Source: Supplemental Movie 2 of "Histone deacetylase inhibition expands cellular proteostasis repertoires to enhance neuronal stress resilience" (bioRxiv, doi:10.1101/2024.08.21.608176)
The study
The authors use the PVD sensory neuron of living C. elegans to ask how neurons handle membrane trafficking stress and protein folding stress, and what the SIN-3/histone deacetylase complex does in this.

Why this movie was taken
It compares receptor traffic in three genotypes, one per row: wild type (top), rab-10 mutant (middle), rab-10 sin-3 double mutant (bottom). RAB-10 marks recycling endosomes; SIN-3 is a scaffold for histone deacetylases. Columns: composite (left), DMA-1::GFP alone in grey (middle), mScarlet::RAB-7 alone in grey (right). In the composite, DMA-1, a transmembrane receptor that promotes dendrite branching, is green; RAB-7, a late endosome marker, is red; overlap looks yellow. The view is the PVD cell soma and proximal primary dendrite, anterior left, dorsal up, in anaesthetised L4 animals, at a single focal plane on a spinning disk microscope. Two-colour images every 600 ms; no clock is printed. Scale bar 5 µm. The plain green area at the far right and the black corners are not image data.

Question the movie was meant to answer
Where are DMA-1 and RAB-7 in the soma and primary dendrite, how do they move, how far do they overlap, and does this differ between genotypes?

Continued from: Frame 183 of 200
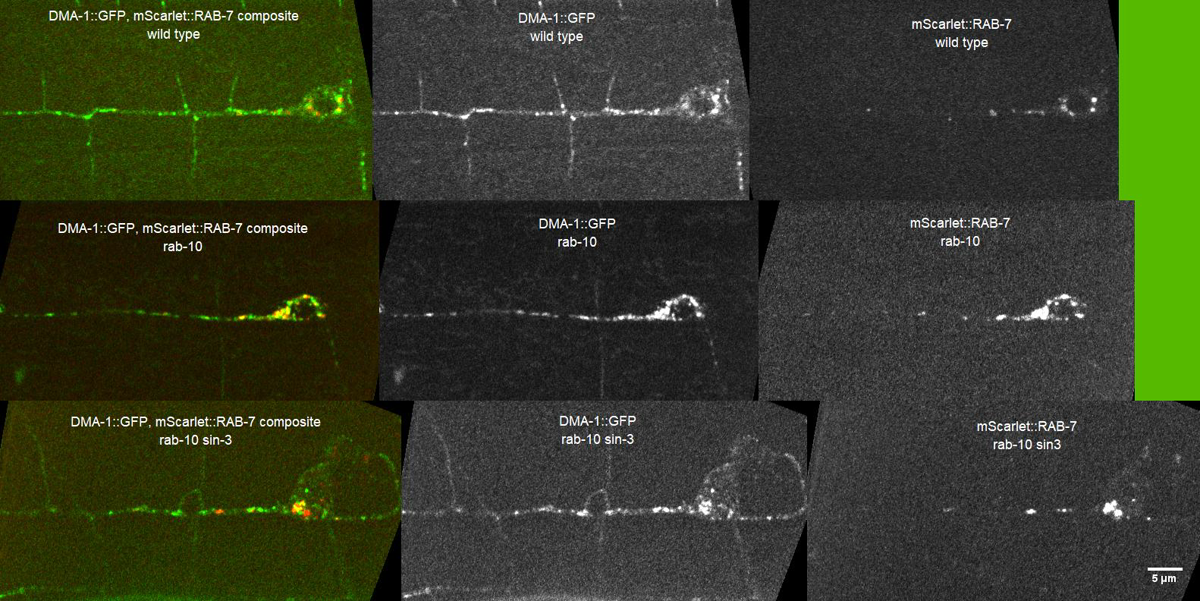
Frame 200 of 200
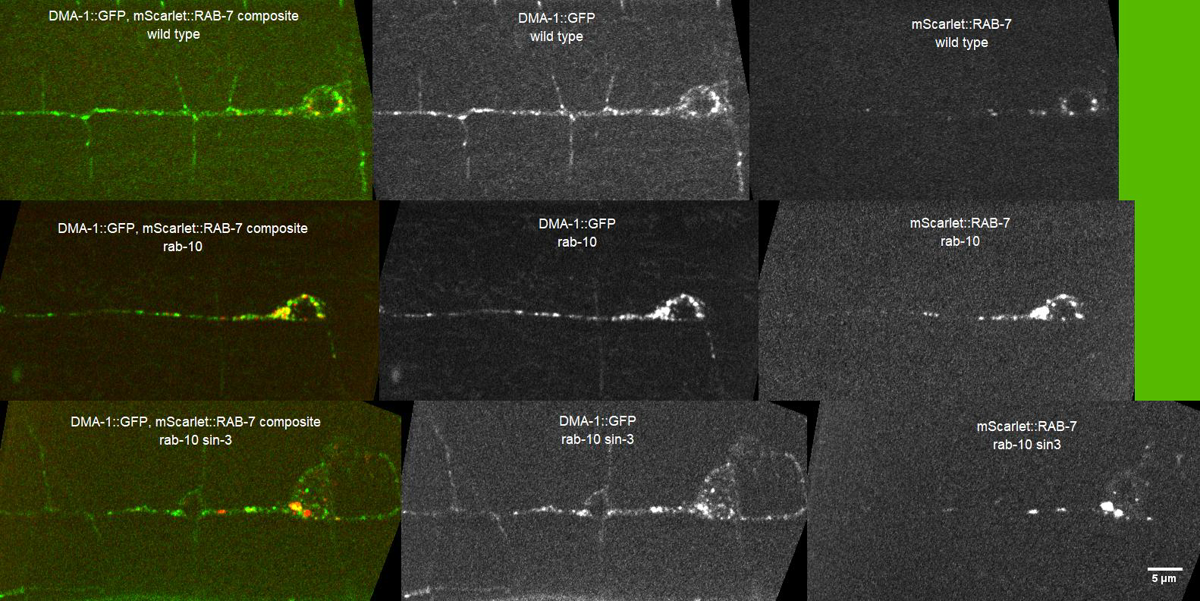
In the rab-10 neuron, a parked late endosome loaded with DMA-1 restarts and runs anteriorly. One RAB-7 body stays still for about 5 s, then covers about 4 µm in the last 5 s, a motor-like speed near 0.8 µm/s, and stops beside the outer pair. A bright DMA-1 punctum moves with it the whole way, so receptor diverted into late endosomes can still be carried outward along the dendrite. The outer pair was a single compact spot until midway through the interval, so its reopening favours docking over stable fusion. In the proximal row, a bright RAB-7 body loosens into several smaller ones, the foremost about 3 µm farther out, through separation of clustered endosomes or fission. The DMA-1-rich soma cluster remains.

In the double mutant, the two separated RAB-7 bodies stay parked and still differ in DMA-1, while the basal cluster rearranges locally. Wild-type branch DMA-1 is unchanged, and perinuclear RAB-7 dims, perhaps through focus.

Over the movie, both mutants move late endosomes, some of them carrying receptor, so receptor retention without RAB-10 probably reflects sorting rather than lost motility. One animal per genotype cannot establish differences in rate.

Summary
PVD's soma makes DMA-1 and ships it along the primary dendrite, where RAB-10 normally helps deliver it to the membrane; RAB-7 late endosomes usually lead to lysosomes. Over about 119 s, the wild-type neuron keeps DMA-1 along its dendrite and branches. Its late endosomes are few and mainly perinuclear; several dendritic ones drift slowly toward the soma, by up to about 6 µm. The rab-10 neuron keeps DMA-1 concentrated in RAB-7-rich clusters in the soma and proximal dendrite. Its endosomes still move both ways, stopping and starting, including an 11 µm outward run near 1.5 µm/s (about 29–37 s), a 9 µm run toward the soma (about 75–92 s) and a DMA-1-bearing anterior run near 0.8 µm/s (about 114–119 s). The double mutant also crowds late endosomes at the dendrite's base, over a smaller area, and more DMA-1 outlines its soma and enters branches. One of its endosomes carries DMA-1 about 23 µm outward near 1 µm/s (about 23–45 s); two others join near 51 s and separate from about 93 s. These speeds suit motor transport. A focus shift explains the abrupt rab-10 change near 92 s.

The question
The movie answers the question partly. Location and overlap differ between genotypes: in the soma, RAB-7-positive areas hold roughly a fifth of the DMA-1 signal in the wild-type neuron, about four-fifths in rab-10 and about half in the double mutant (frames 2–199; exact values depend on threshold). Movement is visible in all three: slow drift and one brief faint run in the wild-type neuron (frames 15–110, 30–34), and long runs, pauses and reversals in the mutants (frames 5–25, 39–76, 50–62, 126–155, 191–199). Individual DMA-1 carriers can sometimes be followed: some travel with RAB-7 (both mutants), others without it (rab-10, frames 44–50; wild type, frames 128–138). One animal per genotype, one focal plane and possibly different display contrast prevent comparison of amounts or rates. Partial restoration of delivery by sin-3 loss is suggested, not shown; surface receptor is not measured.

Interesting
1. Mobile endosomes seem to pass parked neighbours without slowing much (double mutant, frames 50–75; rab-10, frames 50–62 and 126–150). Parking may reflect local tethering or regulation of individual endosomes. Confidence is fairly high, though movers could be exchanged. Photoconverting single endosomes, with faster imaging and a microtubule or ER marker, would test this.

2. A RAB-7-rich body with little DMA-1 docks at a DMA-1-rich site, stays for about 40 s, and a similar RAB-7-rich body then leaves on the far side while receptor stays behind (double mutant, frames 80–200). Docking without lasting cargo mixing is the simplest reading; transient fusion with sorting, or fission, is possible. I am confident of the joining and separation, but not the mechanism. Super-resolution imaging with photoconverted DMA-1 would show whether cargo mixes.

3. In the double mutant, DMA-1 overlaps RAB-7 less, and RAB-7 also fills less of the soma region than in rab-10, though more than in the wild-type neuron. SIN-3 loss may therefore reduce traffic into late endosomes generally, or change receptor sorting. Confidence is low, because focus and display contrast may differ. Blinded volumetric measurements across many animals, including a sin-3 single mutant, surface DMA-1 labelling and PVD-specific SIN-3 rescue would test it.

